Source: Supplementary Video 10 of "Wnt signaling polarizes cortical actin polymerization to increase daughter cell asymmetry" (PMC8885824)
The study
The authors film neuroblasts of the Q lineage dividing in living, anaesthetised C. elegans L1 larvae. They ask how the Q.p neuroblast divides into daughters of different sizes, Q.pa (anterior) and Q.pp (posterior), and test what actin regulators and Wnt signalling do in the division and in what the daughters become.

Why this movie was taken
It is the wild-type (label 'WT') reference for long-term recordings of the QR.a and QR.p lineages, on the right side of the animal, to be compared with a wve-1 (WAVE subunit) conditional knockout. It is a single panel of spinning-disk confocal fluorescence shown inverted, so signal is dark on a pale background. The marker is not stated for this movie; elsewhere in the paper Q cells carry mCherry on the plasma membrane and on histone H2B (chromosomes), and that is probably what is shown. One frame every 2 min, 91 frames, printed clock 0 to 180 min. No scale bar is given, and individual cells are not labelled.

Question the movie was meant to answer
What happens to the cells of the QR.a and QR.p lineages over three hours in a wild-type larva?

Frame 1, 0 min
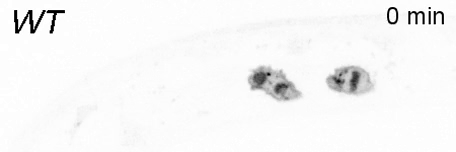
The Q lineage is a small C. elegans family of migrating neuroblasts. On the right side, QR produces QR.a and QR.p, whose descendants travel toward the head. From earlier lineage work, QR.a makes a small anterior daughter, QR.aa, that dies, and a larger one, QR.ap, that becomes the AQR neuron. QR.p makes a larger anterior QR.pa, which divides into the neurons AVM and SDQR, and a smaller posterior QR.pp, which dies (PMC11125515). WAVE activates Arp2/3 to build branched actin, so removing wve-1 could alter migration, daughter size or fate. This wild-type animal supplies the normal sequence for comparison.

The lineage is caught in mid-programme. The rear cell is in metaphase, its chromosomes aligned in a compact plate across the body axis, so it is set to divide along that axis; it is probably QR.p. The plate sits toward the rear if the front lobe belongs to the same cell, as expected for a larger anterior daughter, but dark puncta in that lobe could instead mark a separate, perhaps dying, cell. Ahead, two touching cells are probably the daughters of QR.a, only just out of mitosis: the larger rear one still holds a dense crescent of chromatin, as in a nucleus that is re-forming, while the smaller front one has a rounder nucleus. Ragged membrane around the front cell could be an early protrusion or the uneven surface of a cell finishing division.

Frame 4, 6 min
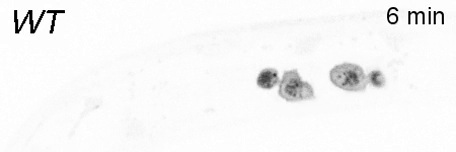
The QR.p neuroblast has divided asymmetrically. Its chromosomes have separated by 2 min, with the rear set close to the posterior cortex, and by 4 min a furrow cuts off a large anterior QR.pa from a small QR.pp, about three to one in visible area at 6 min. In other work, Q.p gets this asymmetry by a spindle-dependent mechanism that does not need myosin (PMC11125515); the off-centre plate and rear furrow fit that. By 6 min QR.pa's chromatin is loosening as its nucleus re-forms, while a thin neck still links the sisters, so abscission is unproven. The front lobe was evidently part of QR.p, since it rounds into QR.pa.

The forward pair also behaves as newborn sisters. The front cell loses its ragged fringe and rounds into a small, compact cell, probably QR.aa, its chromatin still dense, and only a narrow neck joins it to its larger neighbour. That neighbour, probably QR.ap, disperses its crescent of chromatin and pushes out a broad protrusion. Both pairs shift rearward together by 6 min, probably because the animal moved, so no headward migration is evident yet.

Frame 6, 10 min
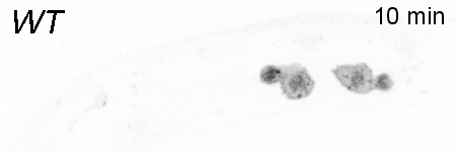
The larger daughters are leaving mitosis and beginning to polarise. QR.pa, oval at 6 min, becomes squarer at 8 min and by 10 min draws its front into a pointed tip aimed at the head, while its chromatin spreads into a diffuse nucleus. This is probably an early leading edge built by actin assembly, though actin is not labelled here. QR.ap withdraws its rear protrusion by 8 min and spreads a faint, thin sheet from the opposite flank, which by 10 min reaches the junction with QR.aa. That could be early motility or the start of wrapping a doomed sister; no engulfment is visible yet.

Both small sisters stay compact and rounded. QR.aa keeps dense chromatin, whereas QR.pp's crescent has filled out into a rounder nucleus, so neither shows clear apoptotic collapse. Each still touches its sister, leaving abscission unresolved. A faint cell nearer the head shifts rearward too, so the animal moved and net migration remains unproven.

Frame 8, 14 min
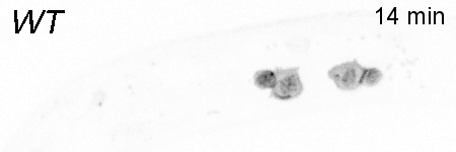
The sister cells are pressing together across broader contacts. QR.pp joins QR.pa through a narrow neck at 10 min, dense spots mark that junction at 12 min, and by 14 min the two meet along a flat, dark, apparently double line, probably two apposed plasma membranes. Their cytoplasm is therefore probably partitioned, though a fine midbody bridge could persist. QR.aa likewise sits closer against QR.ap; the dense spot on its side of the contact could be a midbody remnant or a vesicle. Adhesion probably drives this, with no sign of engulfment yet.

QR.ap gathers its scattered puncta into a streak, then a crescent along one flank, while the opposite sheet grows pointed corners. Membrane or vesicles may be collecting opposite the protrusive side. QR.pa's sharp front blunts, so that first tip was transient rather than a settled leading edge. Both pairs shift headward, but background structures shift too, and QR.pa's front advances less than QR.pp's rear: mostly drift and compaction, not proven migration.

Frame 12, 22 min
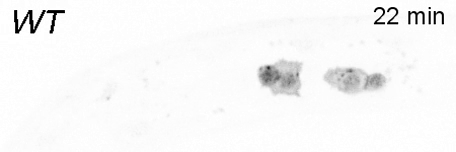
QR.pa is re-establishing a front and stretching toward the head. It loses the protrusion beside QR.pp by 16 min, then from 18 min extends a broad, tapering anterior lobe with its nucleus behind. Background structures drift rearward while this front advances and QR.pp roughly keeps pace with the drift, so this is real elongation, probably driven by actin assembly. The cell body has not clearly translocated. QR.pp stays small and rounded against its sister, with no clear apoptotic collapse.

QR.ap spreads instead of choosing one direction. Its dense crescent breaks into puncta by 16 min and is gone by 22 min, so it was not a stable membrane pole. By then, thin sheets with pointed corners flank its nucleus on both sides and partly cup QR.aa's rear, as its nucleus comes to lie close to their contact. This could be early wrapping or simply adhesion, because QR.aa neither shrinks nor becomes enclosed. Its persistent dense spot now lies away from the contact, favouring a vesicle or an already released remnant over an intact midbody bridge.

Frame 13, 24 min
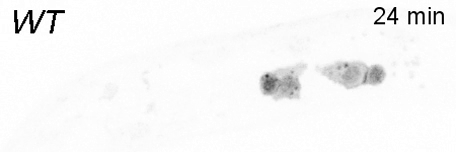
QR.pa and QR.ap are now extending protrusions toward each other, so the gap between the two pairs roughly halves in 2 min. QR.pa's broad front narrows into a pointed, headward tip while QR.pp and the nuclei of both pairs barely shift along the body axis. This is leading-edge growth, probably driven by actin, and not yet translocation of the cell body.

QR.ap draws one rear corner out into a thin process pointing tailward and loses the sharp spike on its opposite corner. Its protrusions are therefore being rebuilt within minutes without a headward front, which fits exploratory spreading better than directed migration. The facing tips could reflect mutual attraction, but chance is as likely, and they do not touch.

Curved, dense lines now mark both sister contacts, supporting separate plasma membranes. QR.aa keeps its bright spot, and neither small sister shrinks or becomes enclosed, so there is still no sign of death or engulfment.

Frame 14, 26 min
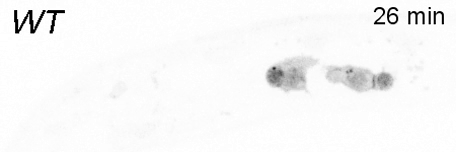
QR.ap and QR.pa keep remodelling their protrusions, and neither cell body clearly migrates. Both pairs shift tailward, but so does a faint background cell near the head, so most of this displacement is the animal moving. Allowing for that, QR.ap's rear process reaches slightly farther and widens at its base into a thin sheet, while its opposite rear corner puts out a fine, filopodium-like thread. Branched actin could support the sheet and bundled actin the thread, though actin is not labelled.

QR.pa's pointed front becomes a pale, rounded lobe with a small spike, set off from the nuclear region by a slight waist. It gains no net headward ground, so the tip was reshaped rather than steadily extended; this could be a broad leading edge or a bleb-like swelling. The facing protrusions still do not touch, leaving mutual attraction unsupported.

QR.aa looks rounder and keeps its dense spot, while QR.pp stays compact behind a dense, apparently double boundary. Neither is collapsing or visibly engulfed.

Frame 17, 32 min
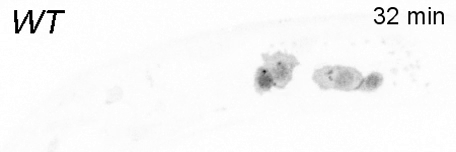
Both pairs now make their first convincing headward advance. From 28 to 32 min the cell bodies and nuclei move clearly farther than the background cell near the head, so animal drift explains only part of the shift. QR.pa's waist fills in and its smooth lobe becomes a broad, ragged-edged sheet, favouring an actin-driven lamellipodium over a bleb. Its nucleus follows. QR.pp keeps pace, becoming oval and tilted against an oblique contact, probably because adhesion tows it, although it could be moving itself.

QR.ap retracts its tailward process and rebuilds the sheet along one flank, with a corner now pointing headward beside QR.aa. Its nucleus shifts toward that flank, so the pair no longer lies along the body axis.

QR.aa gains a spike by 30 min and a pale fringe by 32 min. This could be its own protrusion or QR.ap's sheet reaching around it. Its dense spots rearrange, fitting mobile vesicles, but it neither shrinks nor is clearly enclosed.

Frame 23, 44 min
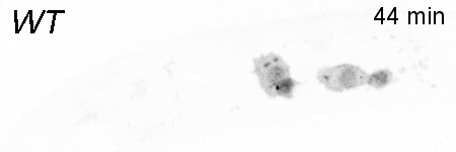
QR.ap overtakes its small sister and becomes the leading cell of the forward pair. QR.aa starts on the headward side, lies alongside QR.ap by 38 min and sits behind it by 44 min, while QR.ap's nucleus moves headward relative to nearby background spots. A broad sheet opens on QR.ap's headward side from 38 min, becomes spiky by 42 min, and is still there at 44 min. The earlier exploratory spreading has thus given way to a headward front, probably built from branched actin. Adhesion probably lets QR.ap pivot past QR.aa without losing contact, although QR.aa's own fringe and tailward spike could reflect some motility. QR.aa keeps its dense spot and shows no collapse or clear engulfment.

QR.pa keeps a ragged, changing front but gains little headward ground. QR.pp roughly keeps pace with local tissue drift, so the pair's rear tapers into a narrower neck: QR.pa may be starting to pull away, though they still touch.

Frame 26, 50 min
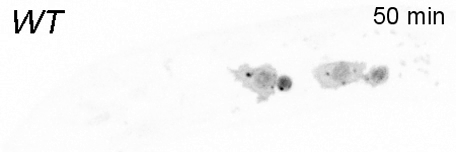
QR.aa now rounds up and is left behind as QR.ap migrates. At 44 min QR.aa still has an angular outline and a tailward spike; the spike thins by 46 min and retracts by 48 min, leaving a compact, smooth sphere at 50 min. This is the first change resembling early apoptosis, as expected from its known fate. In other dying cells, caspases dismantle the cytoskeleton and adhesions, and cell shrinkage could concentrate the marker. Chromatin collapse is not clear, so death remains probable rather than shown.

QR.ap's nucleus moves headward against background structures while QR.aa stays nearly still. A thin pale gap appears between them, suggesting weakened adhesion and no engulfment by QR.ap. QR.ap's broad front sharpens into a tapering, spiky leading protrusion, with a dense, shape-changing patch inside, perhaps vesicles.

QR.pa advances slightly, and QR.pp keeps pace. By 50 min QR.pa's narrow rear has broadened again, weakening the earlier suggestion that it was pulling away.

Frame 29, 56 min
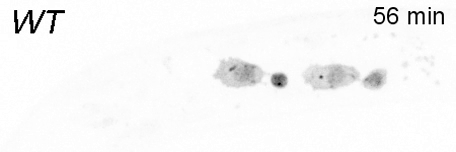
QR.ap breaks its broad contact with QR.aa and migrates headward alone. A clear gap opens by 52 min and widens as QR.ap's nucleus advances against nearly still background structures. At 54 and 56 min a faint thread spans much of the gap, probably a retraction fibre or stretched membrane tether. QR.ap also streamlines: its flank spike is gone by 54 min, leaving a broad, ragged front and a tapered rear, as expected when actin assembly drives the front and contraction pulls in the rear.

QR.aa stays spherical and dense, with a mottled interior, but does not shrink further. It creeps a little headward, mostly by 54 min, perhaps tugged by the thread. Rounding and detachment fit early death, yet no fragmentation or engulfment is visible.

QR.pa also advances and narrows its rear. Its neck to QR.pp thins to a faint strand by 56 min but does not clearly break, reviving the idea that QR.pa is pulling away from its sister. QR.pp lags, angular rather than rounded.

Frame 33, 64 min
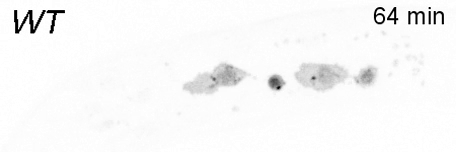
QR.ap resolves a split leading edge into a single headward front. At 58 min it extends two lobes, one headward and one toward its flank. The headward lobe lengthens at 60 min and broadens into a ragged sheet by 62 min, while the flank lobe shrinks and is gone by 64 min. The lobes probably compete for actin regulators or membrane, though neither is labelled. QR.ap's nucleus draws well away from QR.aa and from background structures, so this is true migration. The dense front patch ends at the waist behind the new sheet, consistent with mobile vesicles.

QR.ap's rear sharpens to a point, probably through contraction, and the tether to QR.aa is reduced to short remnants. QR.aa stays round and nearly still apart from drift; a small tailward bump, present from 60 min, could be a bleb, but it shows no fragmentation.

QR.pa keeps reshaping its front but gains little beyond drift. It still meets QR.pp at 58 and 60 min; by 64 min only a faint link spans the gap.

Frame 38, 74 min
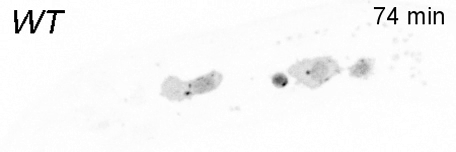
QR.ap is now migrating as a whole cell: its front, nucleus and rear all advance headward by similar distances while nearby background spots stay almost still. Its narrow front becomes a broad, short fan, with dense puncta kept at the waist between fan and nucleus. Its pointed rear persists to 68 min, then retracts into a smooth, rounded end by 70 min, probably as adhesion or the last tether gives way and contraction pulls it in. A small dot of probable membrane stays behind between QR.ap and QR.aa.

QR.aa remains a dense sphere that drifts slightly tailward. Its bump disappears, so blebbing gains no support, and it shows no fragmentation or engulfment.

QR.pa advances modestly, mostly between 72 and 74 min, when its front nearly reaches QR.aa. It may simply be migrating along the same path; neither contact nor engulfment is clear. A faint link to QR.pp persists, so they are not cleanly separated. QR.pp trails, angular and uncondensed, with no sign of death.

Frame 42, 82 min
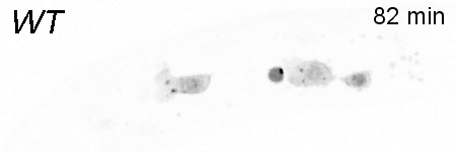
QR.aa keeps changing internally, which fits a death programme but does not yet prove condensation. Its mottled interior becomes smooth from 78 min and briefly shows a paler centre inside a rim at 80 min. QR.pp fades over the same minutes, so part of this paling is probably a focus shift; by 82 min QR.aa only regains about its density of 74 min, yet its interior stays smooth. Its peripheral dense spot enlarges into a cap and swings around to the side facing QR.pa. If H2B is marked, this could be chromatin compacting, as in other apoptotic cells, but the spot's long history also allows a vesicle or membrane clump. QR.pa's front abuts QR.aa at 80 min, then pales without enclosing it, so engulfment remains unproven; QR.pa's nucleus makes no clear headward gain beyond drift.

QR.ap's nucleus and rear advance farther than its front, so the cell shortens as its body catches up, probably through rear contraction. Its fan notches at 78 min and thins into two weak side lobes by 82 min, suggesting its leading edge is being rebuilt.

QR.pp tapers toward QR.pa with only a faint link. Its return to its earlier density at 82 min gives no evidence that it is compacting.

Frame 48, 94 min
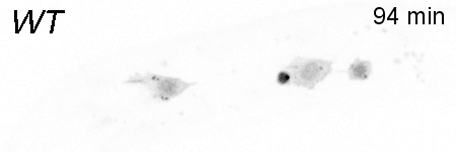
QR.aa condenses, strengthening the case for apoptosis. It loses about a third of its visible area between 82 and 94 min while its signal grows denser, and turns oval at 86 min; its dense cap compacts into a spot that buds toward QR.pa at 90 min, then lies back against the body by 92 to 94 min. This could be a membrane bleb or condensed chromatin. A faint thread trails from its headward side at 92 min, perhaps a stretched membrane tether. QR.aa holds its place against background structures while QR.pa moves away from QR.pp and up to it, so the cells meet and partly overlap. No enclosing cup appears, and any engulfment by unlabelled epidermis would be invisible.

QR.ap migrates headward as it rebuilds its front: the lobe on QR.aa's side fades and the other narrows into a long, spiky leading process, while its rear tapers, probably through contraction.

QR.pa pushes out a ragged flank protrusion. Its link to QR.pp stretches into a fine thread as QR.pp loses its taper and becomes compact by 94 min. This resembles QR.aa's earlier rounding and may be the start of QR.pp's death, but QR.pp is not yet condensed.

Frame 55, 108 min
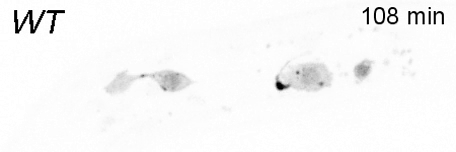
QR.aa enters an advanced stage of probable apoptosis. It becomes oval by 98 min, darkens and merges with its dense spot by 100 to 102 min, and is then a much smaller, nearly uniform body of about half the area it had at 82 min. Threads trail from it headward from 98 to 104 min, and at 108 min a fine arc runs beside QR.pa's front. These could be stretched membrane tethers or part of an engulfing edge. QR.aa overlaps QR.pa, but no closed cup is visible. QR.pa's mobile puncta could be its own vesicles or swallowed fragments.

QR.pa and QR.pp probably separate: their thread is present at 100 min, broken into beads at 102 min and gone by 104 min, when QR.pa's pointed rear becomes blunt. QR.pp then begins to shrink, losing about a sixth of its area by 108 min, but it is no denser than it was an hour earlier. It is rounding up and contracting, an early step that fits its expected death, and not yet condensing as QR.aa does.

QR.ap's front advances and broadens into a lobe on a thin stalk while its nucleus makes no headward gain, so extension now outruns translocation. The lobe could be a migratory leading edge whose cell body will follow, or a growth-cone-like early neurite.

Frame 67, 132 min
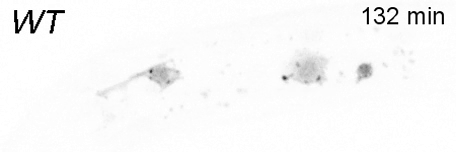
QR.aa's remains are now being broken down or cleared. The dense body splits into two joined lobes by 112 min, compacts again at 120 min with a headward thread, then rapidly loses most of its mass between 120 and 128 min, leaving a small dot by 132 min. This strongly supports apoptosis with corpse clearance, although drift out of focus could add to the loss. The arc beside QR.pa is gone by 112 min without closing, weakening its reading as an engulfing edge. QR.pa's peripheral puncta could be swallowed fragments, but an unlabelled neighbour may be the engulfer.

QR.pa stops elongating and spreads ragged sheets toward its flank and rear, with little net migration. QR.pp rounds into a dense sphere with a small bud by 124 min, consistent with continuing death, but persists.

QR.ap's terminal lobe collapses into a long, slender process whose tip stays nearly fixed after 116 min while the cell body creeps headward. This increasingly resembles an early neurite, although the new spikes around the cell body show that it is still remodelling.

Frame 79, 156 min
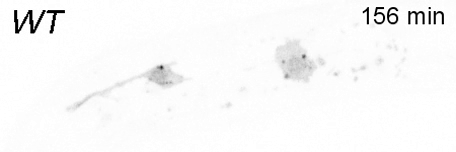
QR.pp now condenses, collapses and breaks up, repeating the fate of QR.aa. It turns angular with two dense corners at 138 min, then oval and denser from 140 min, and is dark and spindle-shaped at 148 min. By 150 min it has abruptly shrunk to a small body with a fuzzy patch beside it, about two thirds of its signal gone in 2 min; by 152 min the remains form a short row of beads, and only faint scattered dots are left at 156 min. This strongly supports apoptosis with rapid corpse breakdown. QR.pa never visibly reaches it, so the engulfer is probably an unlabelled neighbour such as the epidermis.

QR.ap's headward process fades and thins until about 144 min, then its tip swells and at 148 and 150 min throws out crossing spikes, like a growth cone. From there the process thickens and the tip advances steadily to 156 min, well beyond background drift, while the cell body holds its place. Its earlier stall was therefore a pause. A growing process on a stationary cell body fits axon outgrowth by a differentiating AQR neuron, probably built on microtubules with an actin-rich growth cone.

QR.pa stays ragged and undivided. It spreads a broad sheet from its headward flank from 148 min and shifts modestly that way, leaving behind by 148 min a patch that had lain at its rear since about 136 min; this could be trailing membrane or debris. QR.aa's last dot leaves QR.pa's front after 140 min.

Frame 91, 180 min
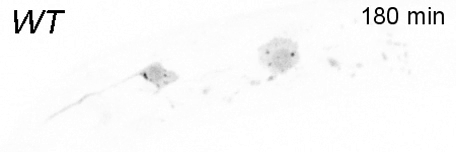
QR.ap is maturing as a neuron while QR.pa stays undivided. QR.ap's process lengthens until about 168 min with little cell-body movement, then its tip gains little beyond the final whole-cell shift. The swollen tip seen at 164 min slims and the shaft thins, probably as a growth cone and membrane are redistributed. Dense puncta collect at the process base and stay there, perhaps vesicles bound for the presumed AQR axon.

QR.pa drops its rear protrusions and becomes rounder. Its nucleus moves headward relative to QR.pp's debris, mostly by 168 min, then wavers, so it is still slowly migrating. Its diffuse chromatin argues against imminent mitosis despite the rounding. A flank spot seems to detach by 180 min, possibly a shed fragment.

QR.pp's faint debris persists, so clearance is incomplete. Over three hours, both small sisters die, QR.ap migrates and grows a neurite, and QR.pa has yet to make its expected division.

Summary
Asymmetric division in the QR lineage gives each pair a small cell that dies and a larger one that survives. QR.p, in metaphase at 0 min, divides by 4–6 min into a large anterior QR.pa and small posterior QR.pp, from a plate already displaced rearward. The pair ahead is probably newborn QR.aa and QR.ap. QR.ap spreads without direction until about 32 min, then builds a headward front, passes QR.aa by 44 min and migrates alone from 52–56 min. By 94 min it has a long leading process; its cell body then nearly stops, and from about 144 to 168 min the process lengthens with a growth-cone-like tip, fitting axon outgrowth. QR.aa rounds at 48–50 min, condenses at 82–104 min and is nearly gone by 132 min. QR.pp detaches at about 104 min, slowly shrinks and rounds, condenses at 140–148 min and collapses between 148 and 150 min. QR.pa migrates slowly and remains undivided at 180 min. Actin assembly probably drives the protrusions, but actin is not labelled.

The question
The movie answers partly. In this larva, both small daughters round, condense and break down, strongly supporting apoptosis (QR.aa at 50, 94–104 and 120–132 min; QR.pp at 108 and 140–156 min). QR.ap migrates headward and grows a long process, clear at 94 and 180 min, as expected for AQR. QR.pa's origin and survival are clear, but its division into AVM and SDQR lies beyond the recording. QR.a's own division precedes the first frame, so its daughters' identities rest on position, size and known fates. The engulfing cells are unseen. In the paper's companion *wve-1* recording all four cells are still present at 180 min, including both presumed small sisters, and one of those extends a process. The losses seen here are therefore not simply what three hours of imaging does, but one animal of each kind cannot show variability or how WAVE acts.

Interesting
1. QR.ap passes QR.aa while still touching it, and their contact breaks only as QR.aa rounds (32–56 min). Early death may release adhesion, or QR.ap's traction may break it. In the *wve-1* recording QR.ap also separates although the presumed QR.aa survives, which favours traction. I am confident of the order, not the cause. Imaging a caspase reporter and cadherin in wild type and *ced-3* mutants would test this.

2. QR.pp stays linked to QR.pa for about 100 min, starts to shrink only when the thread goes (102–108 min), and condenses some 35 min later. Losing the sister link could permit death, or both could follow one programme. Confidence is low, as QR.aa still trailed threads while condensing. Laser-cutting the thread early, with a caspase reporter, would test it.

3. QR.ap's leading process seems to become its neurite: the tip stalls after about 116 min, then branches briefly at 148–150 min and advances on a nearly stationary cell body. The pause may mark a switch from migration to axon growth. Confidence is moderate; labelled microtubule ends, actin and an axonal marker would test it.

